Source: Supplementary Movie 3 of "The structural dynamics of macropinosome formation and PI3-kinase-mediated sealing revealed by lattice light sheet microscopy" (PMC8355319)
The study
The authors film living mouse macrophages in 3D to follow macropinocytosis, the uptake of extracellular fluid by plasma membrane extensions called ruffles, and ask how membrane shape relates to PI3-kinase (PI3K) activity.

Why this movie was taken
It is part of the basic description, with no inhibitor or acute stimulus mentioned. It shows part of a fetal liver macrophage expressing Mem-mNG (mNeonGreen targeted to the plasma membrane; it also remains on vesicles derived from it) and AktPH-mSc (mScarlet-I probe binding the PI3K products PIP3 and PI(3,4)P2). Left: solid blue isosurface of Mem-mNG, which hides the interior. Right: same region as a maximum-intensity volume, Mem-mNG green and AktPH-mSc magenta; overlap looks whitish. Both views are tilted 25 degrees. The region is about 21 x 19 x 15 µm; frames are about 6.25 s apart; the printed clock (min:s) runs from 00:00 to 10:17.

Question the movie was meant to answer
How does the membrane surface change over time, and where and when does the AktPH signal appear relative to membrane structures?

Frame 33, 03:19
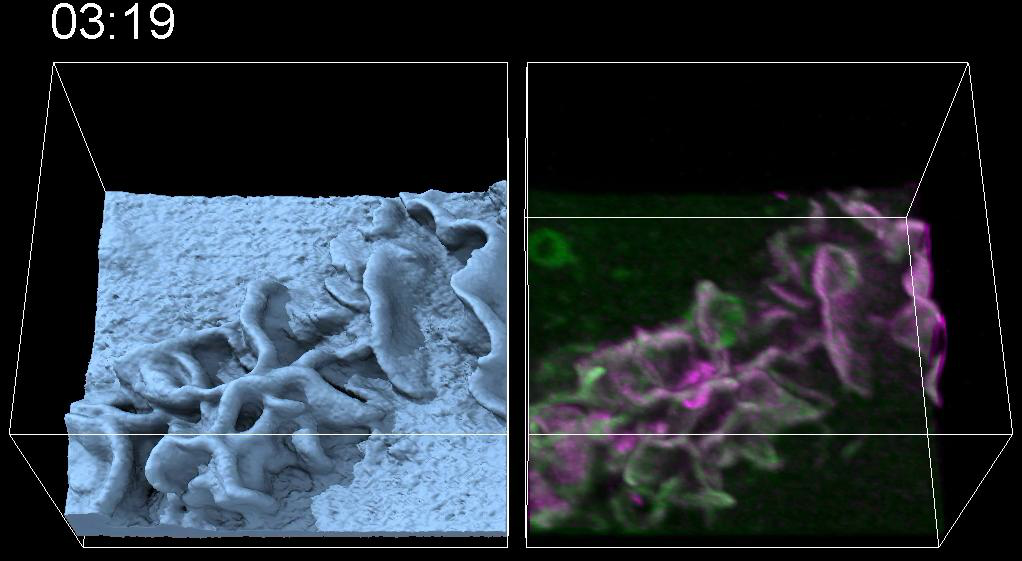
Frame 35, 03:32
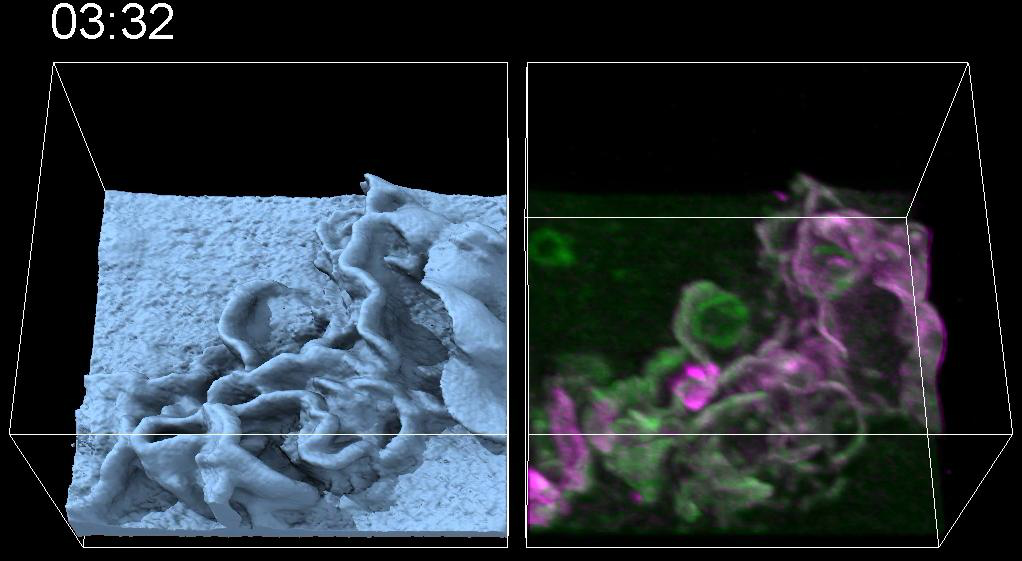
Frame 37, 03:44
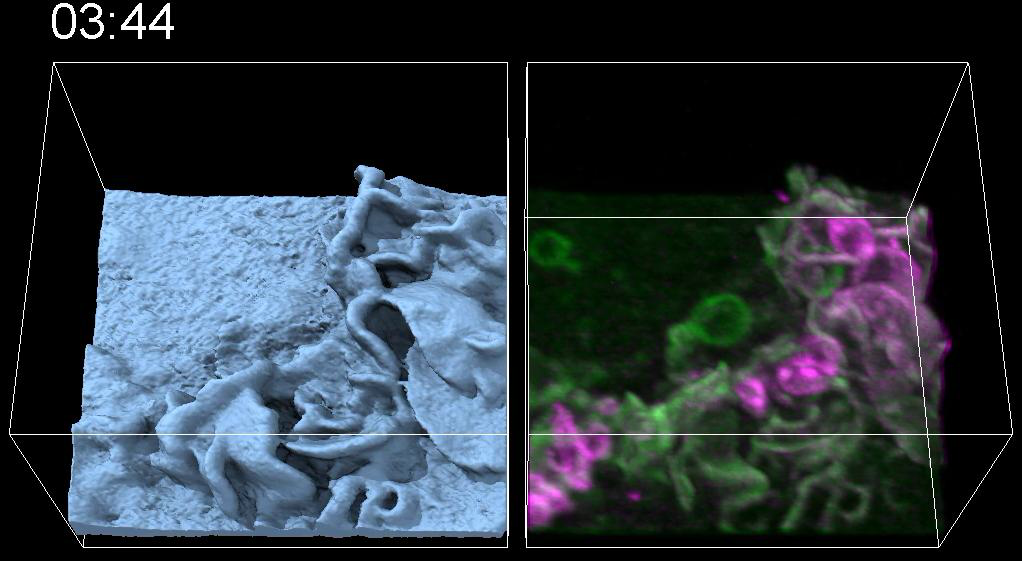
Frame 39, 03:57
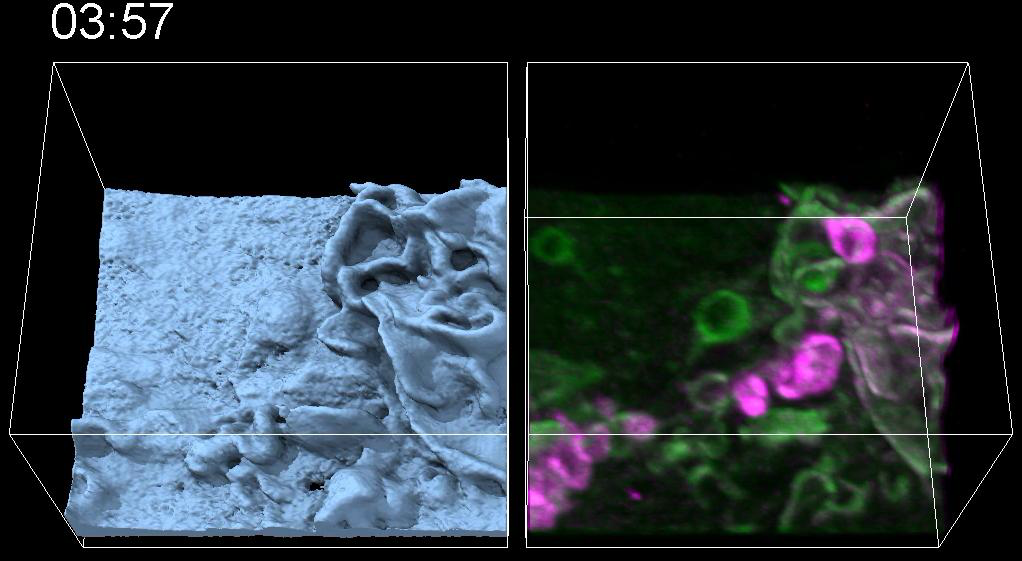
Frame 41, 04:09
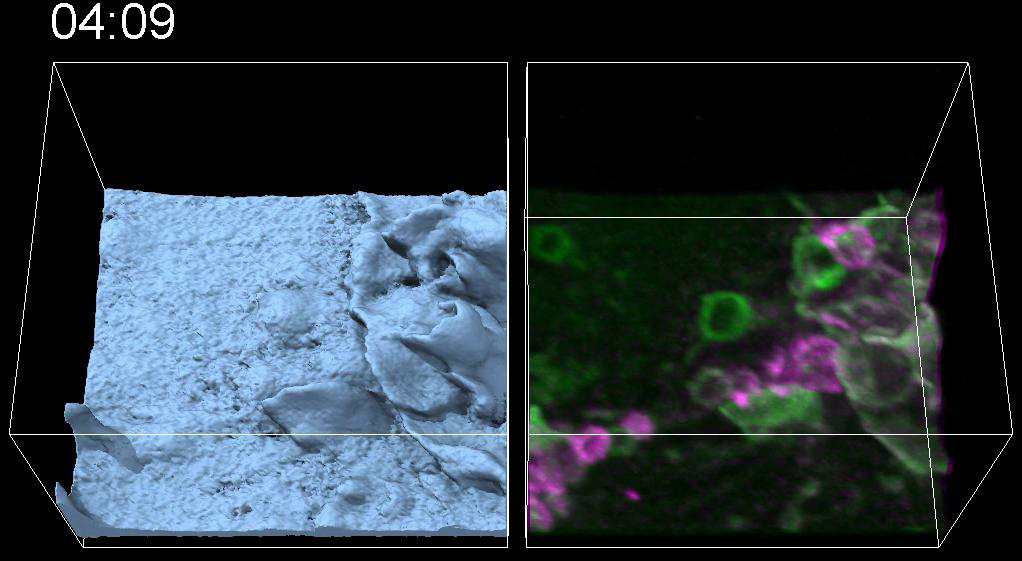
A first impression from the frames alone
AktPH jumps late, on compact bodies that brighten as the ruffles above them fall, then drops while the membrane remains. At the hub, visible holes are lost by frame 32, AktPH peaks in frame 34 and is mostly gone by frame 37. Other bodies peak near frame 39 while overlying folds flatten, then fade with their outlines retained. Falling folds argue against stacked membrane as the cause of the rise. A second, sharper PI3K phase at or just after closure would separate ruffle signalling from a sealing or post-sealing pulse. A late peak around cup closure is already known in M-CSF-treated macrophages, so the novelty lies in seeing it in unsynchronised 3D ruffles.

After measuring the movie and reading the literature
PI3K signal flares on newly forming macropinosomes
In a living macrophage, a lipid-signal probe already present in surface ruffles briefly concentrates on small bodies low in the ruffle region, at least one of which clearly becomes a drinking vesicle as the signal fades; the paper itself describes this same event and marks it in a figure.

Macrophages drink by throwing up ruffles that trap fluid in vesicles called macropinosomes. The first reader saw AktPH, a probe for PI3K lipids, flare late on compact bodies in the second ruffling burst, then drop while membrane stayed.

First, what could not be tested. There is no fluid dye to show when a pocket seals, and the renderings are projections with clipped peaks, so AktPH per membrane area is unknown. The bodies were picked for brightness.

The flare itself is real. In 4 of 4 tracked bodies AktPH relative to membrane rises and falls, at every disc size tried. At the hub the ratio goes 1.08, 2.24, 0.76 at frames 28, 34, 37; two ridge bodies peak near 2.6-2.7 and a rear body near 1.9. An old vesicle and a neighbouring sheet show no such spike. From the side, the hub and ridge spots sit near the cell surface. Stacked membrane is an unlikely main cause.

Several parts of the description are weaker. The signal ramps from early ruffling and does not simply jump. Exact peak frame shifts with disc size in 2 of 4 bodies. Ruffles near the hub and rear are not falling at the peak; only local ridge folds flatten. A body is followed continuously into a ring in only 1 of 4 cases, the middle ridge; hub and rear identities are lost in overlapping membrane, and a small late-burst body fades without leaving its own ring. A dark opening lies at or beside the hub in frames 33-34, so closure before the peak is plausible, not shown.

Elsewhere, 1 of 2 independent untreated movies repeats it clearly: Movie 8; Movie 5 is weak. In the one LY294002 movie, ruffles form but 0 of 16 sampled frames contain a bright body. That supports PI3K dependence, not timing. The best account is transient recruitment to forming macropinosomes around closure. Sealing at the peak, a second PI3K phase, and PIP3 versus PI(3,4)P2 remain untested.

The paper already reports this. Its movie description lists closure at 03:07-03:13 and post-closure recruitment at 03:25 and 03:57, the finding's own frames. Figure 2 arrows the hub, scans a line through it and shows it from the side; Figures 1, 4 and 5 show similar bodies. The abstract says activity begins early and peaks at the base after closure. Earlier work put a PIP3 peak 20 s after ruffle closure in M-CSF-treated macrophages. The suggested novelty, the peak in unsynchronised 3D ruffles, is the paper's own result. What is left is a caution: candidate closures were located by AktPH, and confinement before sealing could give the same ramp.

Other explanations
1. Stacked membrane or projection overlap as main cause. About 8%. Against: A/M rises in 4 of 4 at all disc sizes, and hub and ridge spots are discrete in the orthogonal view. For: M also rises in the hub (73 to 103) and rear (76 to 119 at frame 38), and projections cannot be area-normalised.
2. Peak in a cup or narrow-necked pocket still open, by confinement of PIP3. A timing variant of the best explanation, not an exclusive alternative; about 35% for at least some bodies. For: smooth ramp, opening at or near the hub in frames 33-34. Against: holes had disappeared by frame 32; authors read closure at 03:07-03:13. Untested.
3. Late signal largely PI(3,4)P2 rather than new PIP3; about 30% for a substantial part, compatible with the best explanation. A review reports PI(3,4)P2 appearing as PIP3 disappears. Untestable with AktPH.
4. Display or imaging artefact; about 2%. Against: different time courses in neighbouring structures, no repeated frames (minimum difference 5.18), stated bleaching under 5%. Clipping is present (133-250 saturated px per disc at peak).
5. Bodies changing identity or moving through the disc; about 10% as a cause of the decline, not the rise. For: hub and rear lineages are unresolved and neighbours enter the discs. Against: the hub blob itself shrinks from 917 px at frame 34 to 49 px at frame 36, and the middle-ridge ring is followed as it dims.

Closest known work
PMC8355319 (source; opened): same movie, event and interpretation. Left over: only an A/M time course for 4 bodies and the caution about closure timing.
PMC4310286 (opened, passages): M-CSF-treated bone marrow macrophages; PIP3 ratio peak 20 s after ruffle closure. Same transient; differs in stimulus, 2D imaging at 20 s intervals, and reference point (ruffle closure, not sealing). It also summarises earlier work placing PI(3,4)P2 during cup closure.
PMC4179697 (review; opened, passages): PIP3 rise after circular ruffle formation, cup confinement amplifying signals, PI(3,4)P2 appearing as PIP3 disappears.
PMC7614961 (not opened, abstract opening only): PIP3 domains in Dictyostelium cups; different organism.

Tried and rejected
- Global brightening: rejected. Repeated or spliced frames: none.
- Disc-size dependence: rise robust in 4 of 4; exact peak frame not robust in 2 of 4.
- 'Falling folds' as a general feature: not supported for hub or rear; kept locally for the ridge. My earlier use of side-view column 760 for the rear was misplaced; column 600 is nearer that body.
- Distinct second phase: no clear trough.
- Closure time from surface holes: ambiguous.
- Continuous body-to-ring lineage: clear in 1 of 4 only.
- Movie 5 as an early-peak replicate: weak; the large macropinosome is strongly magenta only at 08:07-08:35, after surface closure at 03:24-03:31.

